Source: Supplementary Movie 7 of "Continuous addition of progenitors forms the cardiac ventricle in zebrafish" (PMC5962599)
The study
The authors made transgenic zebrafish carrying reporters driven by 3.2 kb of DNA upstream of tbx1, a gene of the cardiopharyngeal field (the tissue that gives rise to heart and head muscle progenitors). They use light-sheet imaging and lineage tracing to ask where heart progenitors lie and how they join the heart.

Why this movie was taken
It looks at the beating heart of one live embryo at about 28 hours post fertilization, reconstructed from high-speed light-sheet (SPIM) imaging and played in slow motion over a cardiac cycle. The embryo is tbx1:EGFP;myl7:DsRed2, but only EGFP is shown, here as one greyscale panel; bright means tbx1 reporter expression. The reporter is not limited to the heart; it also labels the pharyngeal arches. The related time-lapse was a right-side lateral view, anterior up; the same orientation is likely here but not stated. The supplement calls it a volume rendering. No frame interval, clock or scale bar is given.

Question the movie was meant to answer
How do tbx1 reporter-expressing cells in and around the heart behave during a cardiac cycle?

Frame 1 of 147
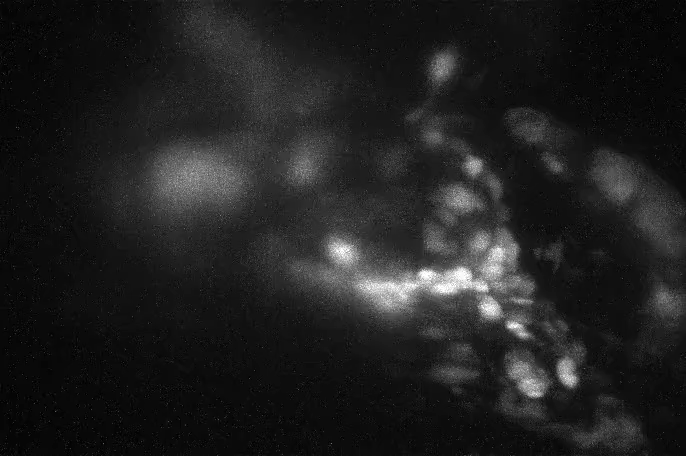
At about 28 hours, the zebrafish heart is a simple tube: a single-layered myocardium around cardiac jelly and an inner endocardium. It is known from other work that its early contractions are peristaltic and start at the venous pole, where a broad pacemaker area lies at 28 hours (PMC7914448), and that excitation runs one way from sinus venosus to outflow tract (PMC8371477). The tube is also still growing, as late-differentiating second heart field cells join its ends while it pumps. Cells with tbx1 reporter activity may therefore lie within the beating wall, at its poles, or in neighbouring pharyngeal tissue.

Here the reporter marks a patchy set of cells rather than a continuous tube. Bright cells form a compact chain that meets a curved string of dimmer cells, with one isolated bright cell beside the chain's other end. A companion time-lapse of this embryo that also shows myl7 places the string in the myl7-positive atrial wall, the chain on the atrium's more weakly myl7-positive venous side, and the isolated cell at the atrioventricular boundary. The large hazy domain beyond has little myl7 yet, but lies where the ventricle later comes into view. The outlying cell, the paired cells and the broad band beyond the string lack detectable myl7. EGFP is stable, so it can report past tbx1 promoter activity, and one frame cannot show whether a segment is contracting or filling.

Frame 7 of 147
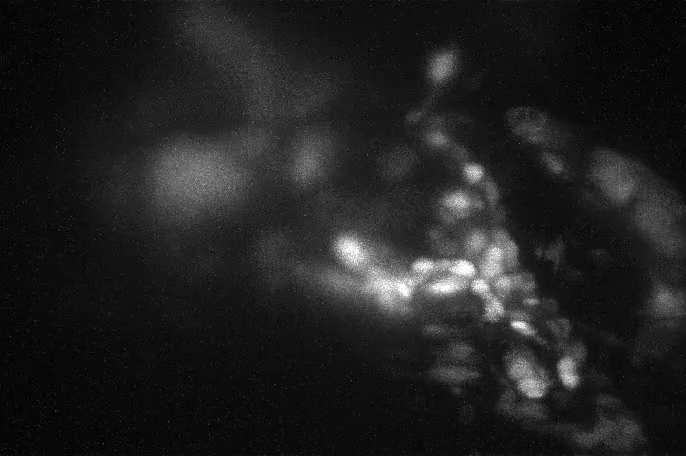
Two parts of the atrium are moving out of step, while neighbouring tissue stays still. The chain's upper cells lift away from their lower neighbours until a dark gap separates the two rows, so the venous segment is probably relaxing and reopening. Cells in the curved string, the atrial wall opposite, still slide toward the chain, so wall and chain approach by about a tenth of their separation. The isolated bright cell at the atrioventricular boundary shifts steadily toward the chain, by about a third of its width. The outlying cell, the paired cells and the distant hazy domains hardly move, so this is local tissue motion rather than drift of the embryo.

A venous segment that reopens while tissue farther downstream is still being drawn in fits a contraction wave that has already passed the venous side. The moving cells are therefore in the wall or mechanically coupled to it; movement alone cannot separate actively shortening myocardium from cells being pulled. The opening gap could instead mark cells tilting through the optical plane, which could also explain brightness changes too quick for new EGFP synthesis.

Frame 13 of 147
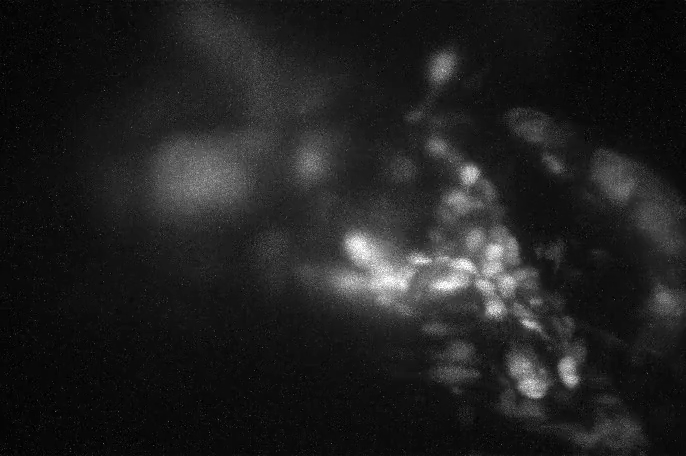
The atrial wall has reached its turning point while the atrioventricular boundary is still moving. The string cells that were sliding toward the chain come to rest, and those on its outer side just begin to shift back outward. The chain's upper row rises only slightly more and narrows into a thin strip, so the venous segment has almost finished reopening. The isolated bright cell at the atrioventricular boundary keeps moving toward the chain, by another third of its width. Activity is thus passing from the venous side toward the ventricle, as expected of a wave along the tube, though traction from the ventricle could also draw this cell in.

A faint, reporter-positive arc now shows more clearly around the near end of the dark gap, linking the two rows. The gap may therefore be a lumen or fold bounded by continuous tissue rather than two unrelated layers parting, though a single optical view cannot settle this.

The outlying cell and the paired cells stay put. The upper cells' thinning and the dimming of a neighbouring cell probably reflect stretching or tilting out of plane, not reporter loss.

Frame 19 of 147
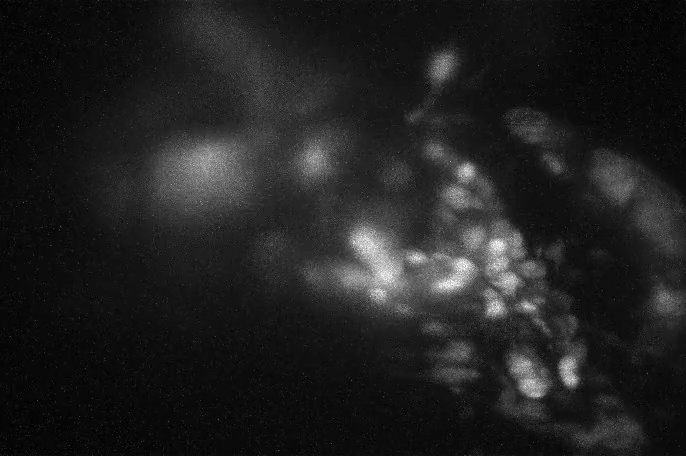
The atrial wall has begun its return stroke, while the atrioventricular boundary is still being drawn in. Cells along the curved string and where it meets the chain now shift outward, away from the chain, by about a third of a cell width. The isolated bright cell leans further inward, but more slowly, until it forms one oblique bar with its neighbours, and a small cell just beneath it becomes distinct. The atrium is therefore probably starting to relax and refill before its atrioventricular end has finished moving, again as in a wave passing toward the ventricle; recoil or traction from the neighbouring chamber could add to it.

The chain's upper row, a near-continuous strip before, breaks up: its near piece stands alone, while its far cell joins the lower row as a hook. The gap is thus closing at the far end while its near-end arc fades, which weakens the earlier idea of a stable, continuous rim and better fits cells sliding or rotating through the optical plane. The chain has almost stopped rising, and the outlying and paired cells stay fixed. Such uneven motion suggests that the wall is twisting or bending as well as widening.

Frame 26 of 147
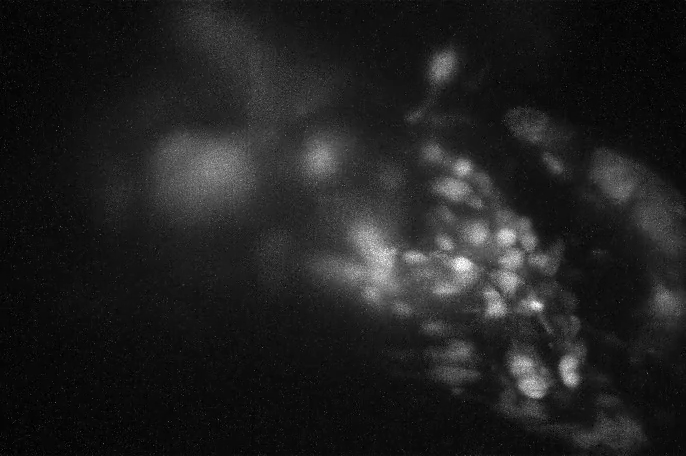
The atrial wall is expanding faster, and the atrioventricular boundary has reached the end of its inward movement. Where chain and string meet, cells spread outward by roughly half a cell width: they shift away from the chain, the cells above them rise, and small cells once hidden or dim become separately visible between them. The atrium is probably relaxing and refilling, although a neighbouring contraction could also pull its wall outward. The order so far, venous chain first, then string, then atrioventricular boundary, fits a mechanical wave passing along the tube from inflow toward ventricle.

The oblique bar containing the atrioventricular cell comes to rest near the chain, as it and the small cell beneath it blur and dim, and the hook's lower limb fades as its upper cell sharpens. These cells are probably moving in depth rather than losing EGFP. The chain hardly moves in the plane, and the outlying and paired cells remain fixed.

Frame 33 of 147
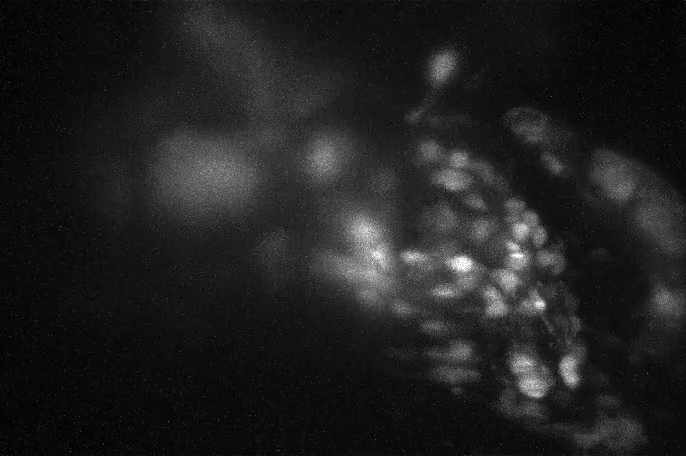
The atrial wall where chain and string meet is making its largest outward movement, and this now looks more like a chamber ballooning than sliding. Cells on its outer flank shift out and slightly up by almost a full cell width, packing into a narrow file along the edge, while string cells on the opposite side of the widening dim area rise by about half a cell width. Between them, a small cell fades from view and its larger neighbour dims, so both are probably moving out of focus rather than losing EGFP.

Surrounding cells parting around a darkening centre fit an atrium filling with blood, with its near or far wall bowing in depth. A rotating tube could look similar, and with no blood signal the lumen is inferred. The chain's brightest cell, called the bright cell from here on and distinct from the isolated cell at the start, barely moves just below the dim area, as do the outlying and paired cells, so expansion is one-sided, perhaps because that border is stiffer or anchored. The atrioventricular cell has turned and begins to shift back away from the chain, so this end of the tube has also started its return.

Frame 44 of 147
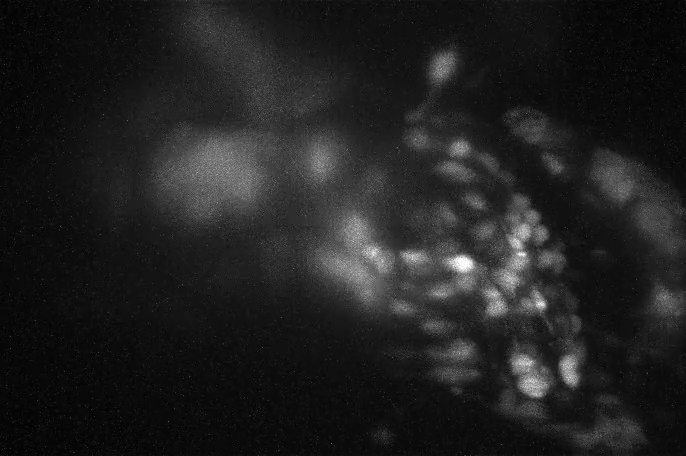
The atrial wall is still expanding, but the movement is now concentrated in the curved string's upper cap. The leading cell there shifts up and outward by about its own width, and its two neighbours rise almost straight up, so the gap between leader and neighbour widens. This divergence suggests that the cap is being stretched or is rotating, rather than carried along as a rigid block. The packed outer flank, which moved earlier, now barely shifts, and the bright cell and chain hold position. This region may be approaching full distension while the cap is still filling, though traction from a contracting segment elsewhere could also produce this pattern.

Downstream, the atrioventricular cell moves further away from the chain, while the small round companion beyond it reaches its closest point to the atrium and starts back. The large hazy domain still shifts toward the atrium. These tissues turn later with distance from the atrium, as a wave running into the ventricle would make them do.

The outlying cell and the foot of its thin process remain fixed as the leading cell approaches, so that cell is probably not rigidly coupled to the beating wall. A cell inside the dim area weakens and narrows, again consistent with movement in depth.

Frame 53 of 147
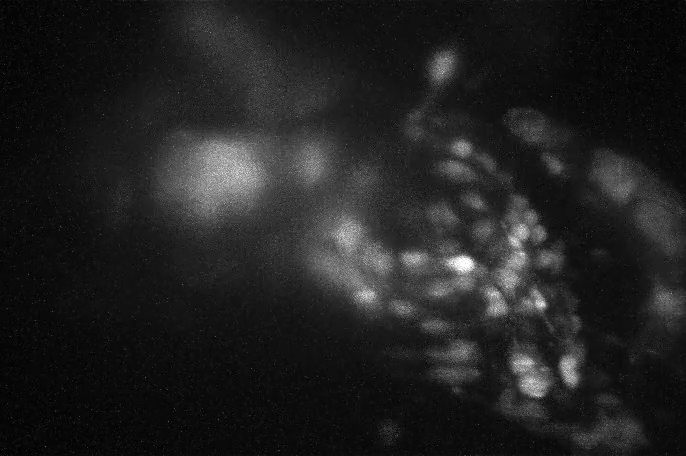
The atrial wall has almost stopped moving in the plane, while motion continues in the hazier atrioventricular and ventricular tissue beyond the chain's other end. The packed flank, the bright cell and the cap's inner cells hold their places, which fits an atrium near full distension or a pause between phases. The cap's leading cell stops rising and fades beside the still-visible process of the outlying cell, so it has probably tilted or moved out of focus.

At the hazy end, a compact cell that had faded sharpens again at the lower border, the atrioventricular cell above it edges away from the chain, and a small cell between them blurs. The large domain brightens together with the border cell, too fast for EGFP synthesis, so both have probably rolled or bowed into focus. The domain also reaches its closest position to the atrium while its round companion already moves back toward it. In the companion time-lapse this domain occupies the place where the ventricle becomes visible, so it is probably ventricular or arterial tissue, and its late turning would be the last step of the wave. A shape change through blur could exaggerate its shift.

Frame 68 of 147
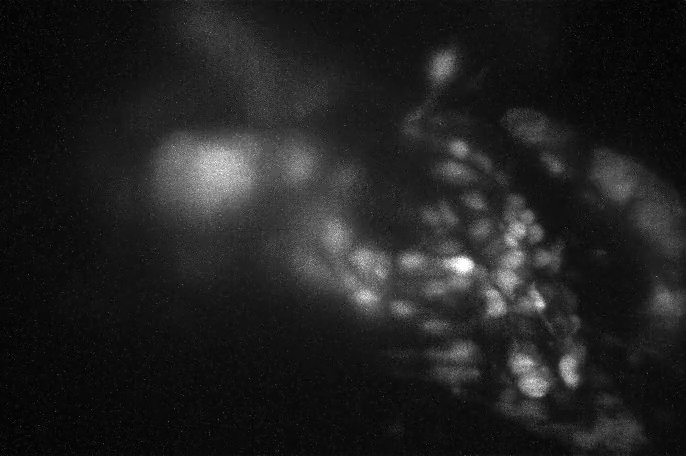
The moving deformation now lies mainly in the atrioventricular tissue beyond the chain's far end, which swings away from the chain while the atrial wall beside it stays nearly still. The upper cell there, which sits at the atrioventricular boundary, its faint neighbour and the small round companion all shift the same way by about half a cell width, the large domain now follows them by less, and the lower border cell holds still. This graded motion suggests an arm of tissue bending about an anchored lower edge. The open space between it and the string's cap widens, probably as the tube downstream of the atrium relaxes and refills, though blood movement is not shown and traction elsewhere could also pull it.

The upper cell brightens briefly, then softens, while the blurred cell beside it resolves into distinct cells, so the arm is probably also turning in depth. Its shared motion with the companion strengthens the case for mechanical coupling, and both lie within myl7-positive tissue in the companion time-lapse of this embryo, so they probably belong to the heart. The chain, bright cell and outlying cell stay put.

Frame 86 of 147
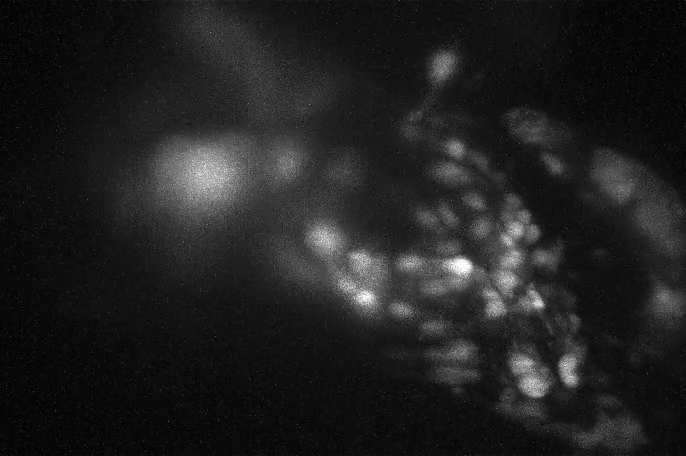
The arm of tissue beyond the chain's far end keeps swinging away from the chain, but slowly and without a jump, as if this segment were in a long filling phase or being drawn out by traction elsewhere. Its upper cell, at the atrioventricular boundary, moves steadily outward by about a third of a cell width, becoming rounder and sharper, while the border cell below stays put and a small neighbour beside it resolves. The hinge-like bending therefore persists, with the near cells probably rotating into focus.

The round companion moves the same way and the large domain's core now follows, both becoming slightly softer and dimmer. This shared motion fits a ventricle filling as one chamber, though defocus could exaggerate the domain's shift.

The string's cap and packed flank edge inward by only a small fraction of a cell width. This slow sagging, while the downstream tissue expands, might mean that some blood is already passing from a relaxed atrium toward the ventricle; it is far too slight and slow for a contraction. The chain barely moves, and the outlying cell remains fixed.

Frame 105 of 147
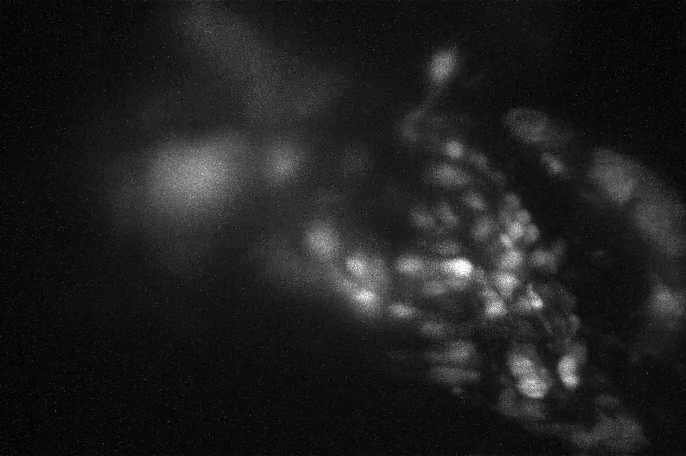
The arm beyond the chain's far end is nearing the end of its outward swing, and most of its remaining motion is probably in depth. Its upper cell creeps only a little further, stays bright through most of the interval, then dims late. The two cells nearer the border soften partway through and then sharpen again, slightly displaced. Neighbours changing out of step fit a wall rolling through focus, with some cells leaving as others enter; EGFP loss or bleaching would be neither this fast nor this patchy, and the bright cell dims only slightly.

The large domain still edges away from the chain after the upper cell and round companion have almost stopped, and both domain and companion fade. The ventricular end thus finishes its movement later, although spreading blur may exaggerate the domain's shift.

The chain and packed flank are nearly still, but the string's inner cap cell keeps sagging toward the chain by about a quarter of a cell width. This slow creep fits a relaxed atrium that loses a little volume while the ventricle finishes filling; without a blood signal, passive traction remains equally possible.

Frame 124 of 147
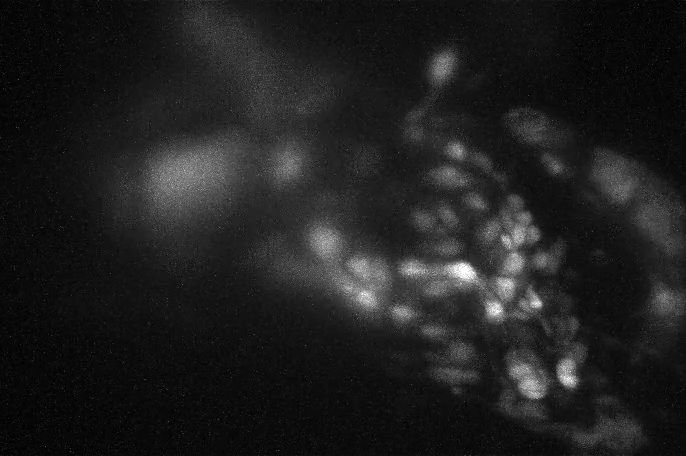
The heart holds nearly still for most of this interval, then a new beat seems to start at the venous side. In the last few frames the bright cell and its horizontal neighbour slide together, away from the dim atrial area and toward the lower row of cells, by a fraction of a cell width. The link between them strengthens, and a thin connection from the bright cell toward the cell below it becomes clearer. The cap and packed flank shift only slightly, and the outlying cell stays fixed, so whole-embryo drift is unlikely.

This late onset after a long quiet phase is the opposite of the lifting that separated the chain's rows at the start of the movie. It probably marks the venous segment beginning to contract, as expected if excitation starts at the venous pole (PMC7914448), although the shift is still small.

The arm beyond the chain has stopped swinging outward: its upper cell and round companion edge back toward the chain. The upper cell brightens and then dims while a cell nearer the border spreads into haze, so the arm is probably still rolling in depth. The large domain still creeps the other way as it fades, so the ventricular end again turns later than the arm; this lag does not argue against coupling.

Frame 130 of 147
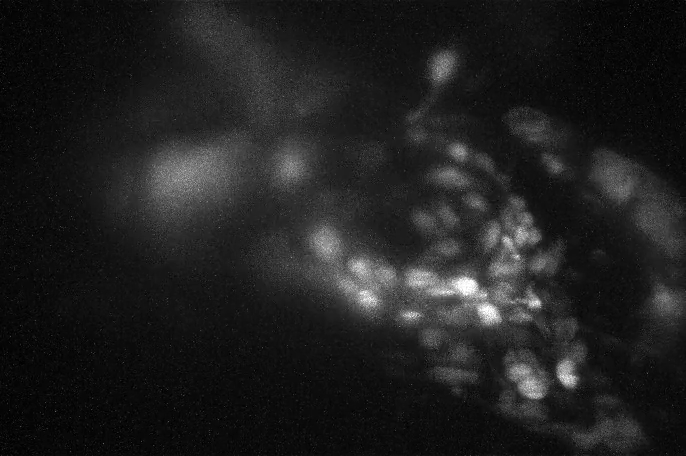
The new movement has grown into a clear stroke, so the late shift I flagged last time was its start and not jitter. The bright cell keeps moving steadily away from the dim central area, by most of its own width, while its horizontal neighbour follows about half as far, so the bar they form tilts. The bright cell closes roughly a third of the distance to the cell below it, which itself moves only slightly, and later. Cells inside the dim area and in the cap barely move, so a gap opens behind the bright cell.

This localised drawing together is probably a segment beginning to contract, with the cap not yet engaged, much as the string moved after the chain earlier. Pulling by an unlabelled neighbouring segment remains possible.

A cell below the bar flattens, another at the junction with the packed flank turns sideways, and one beside it blurs, suggesting that the wall is also compressing or rotating in depth. The arm edges back only slightly, and the outlying cell stays fixed.

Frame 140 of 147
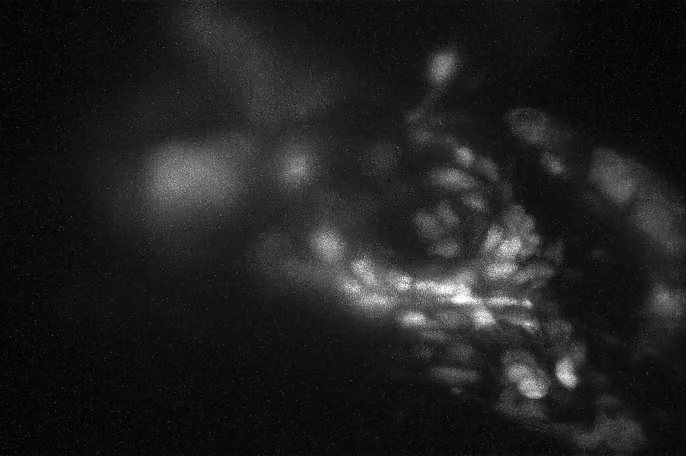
The stroke is now reshaping the wall rather than just moving it. The bright cell continues away from the dim central area, but more slowly, and its neighbours line up with it into a narrow, almost continuous strip; a chain cell on the arm side also slides in to join the row. Past the bright cell, toward the flank, blurred cells become thin parallel streaks. Such flattening could mean cells are being squeezed between layers or stretched along the wall, or that the wall is rolling edge-on. The bright cell itself flattens and dims late, so it is probably tilting out of focus rather than losing EGFP.

The flank cells become a tighter, brighter cluster, which fits segment shortening better than simple stretch, though rotation in depth could also bunch them. The cap's leading cell starts to shift back, while cells inside the dim area barely move, so engagement of the string is still weak. The round companion edges further toward the chain, and the outlying cell stays fixed. The strip recalls the early movie, supporting a recurring beat phase, but active contraction remains unproven.

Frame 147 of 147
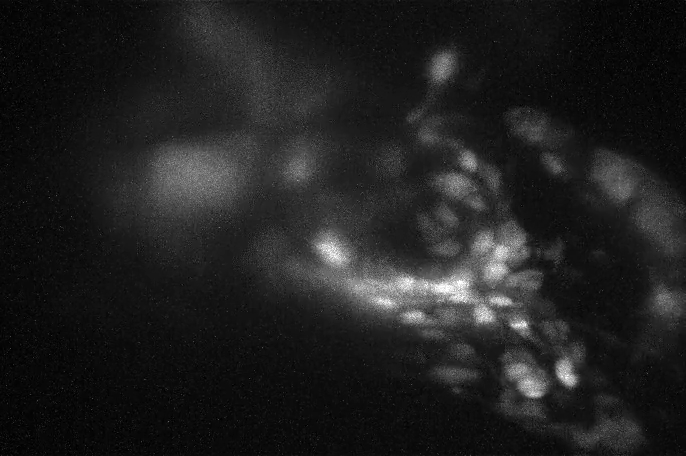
The contraction has now spread from the venous side into the atrial wall: flank, cap and arm all move toward the chain, as expected if a contracting segment is drawing its surroundings inward. The upper flank cells travel furthest, about half a cell width, while the cap's inner cells and the arm's upper cell follow by less. The chain itself has stopped moving away from the dim area, so the venous segment has probably reached its most closed state just as the atrium engages. Cells inside the dim area still barely shift.

The chain cells nearest the arm blur into a continuous hazy band as the arm's upper cell sharpens and brightens, so this wall is probably rolling in depth. The thin streaks beside the flank shorten into separate cells, and the flank cluster opens into distinct cells; this weakens my earlier reading of its bunching as shortening.

The outlying cell remains fixed, so it is probably not coupled to the beating wall. The atrial wall and atrioventricular cell are moving inward just as they were in the opening frames, so the movie ends shortly before the phase at which it began. Which individual cells shorten, and which are only carried, cannot be told from EGFP.

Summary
In the 28-hour zebrafish heart tube, contraction normally passes from inflow to outflow (PMC7914448, PMC8371477). This movie follows tbx1 reporter-positive cells through almost one beat. A companion time-lapse of the same embryo with myl7 shown places the string in the atrial wall, the chain on its venous side, and the isolated bright cell of frame 1 (the arm's upper cell later) at the atrioventricular boundary. In frames 1–13 the chain's rows part, so the venous segment is probably reopening, while the atrial wall ends its inward movement and the atrioventricular cell is still drawn in, until about frame 24. The atrial wall then expands from about frame 10 to 44, probably filling, and holds with slight sagging until about frame 120. Meanwhile the arm swings outward, until about frame 100, probably as the ventricle refills. From about frame 120 the chain is pulled away from the dim atrial area and closes the venous gap; flank and cap follow by 147. Frame 147 approaches frame 1 but does not quite reach it. The frame interval is unknown, so real durations cannot be given.

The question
Reporter-positive cells in chain, string and arm all move cyclically, each segment with its own timing, so they lie in the beating wall or are tightly coupled to it. The companion, and probably the large hazy domain, move too and lie on the ventricular side. The outlying cell, the paired cells and the broad band on the far side of the string stay fixed and lack detectable myl7, as expected for tissue outside the beating heart, such as pharyngeal arches. Brightness changes mostly reflect movement in depth, since EGFP cannot turn over within a beat. EGFP alone cannot show which cells shorten and which are carried.

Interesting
First, the turning points form a sequence: the chain is most displaced near frame 141, the atrial wall is furthest in at about frames 6–11 of the next cycle, the atrioventricular cell at about 24, the companion at about 33–38 and the large domain at about 53. This looks like a wave travelling from the venous side to the ventricle. I am fairly confident of the order, less of the exact timing at the blurred end; a calcium reporter with a blood marker, tracked in 3D, would test it.

Second, the first clear stroke appears in the chain, where reporter is strong and myl7 still weak, although these cells become more strongly myl7-positive in the companion series. Late-differentiating venous cells may thus already beat, or may be pulled by neighbours. Confidence is moderate; cell-resolved calcium imaging would distinguish these.

Third, the outlying cell stays fixed although its process reaches toward the moving cap. It could be a cell not yet integrated, but in the companion series it stays myl7-negative and is lost from view within a few hours without being seen to join the heart. Photoconverting it and following its fate would settle this.

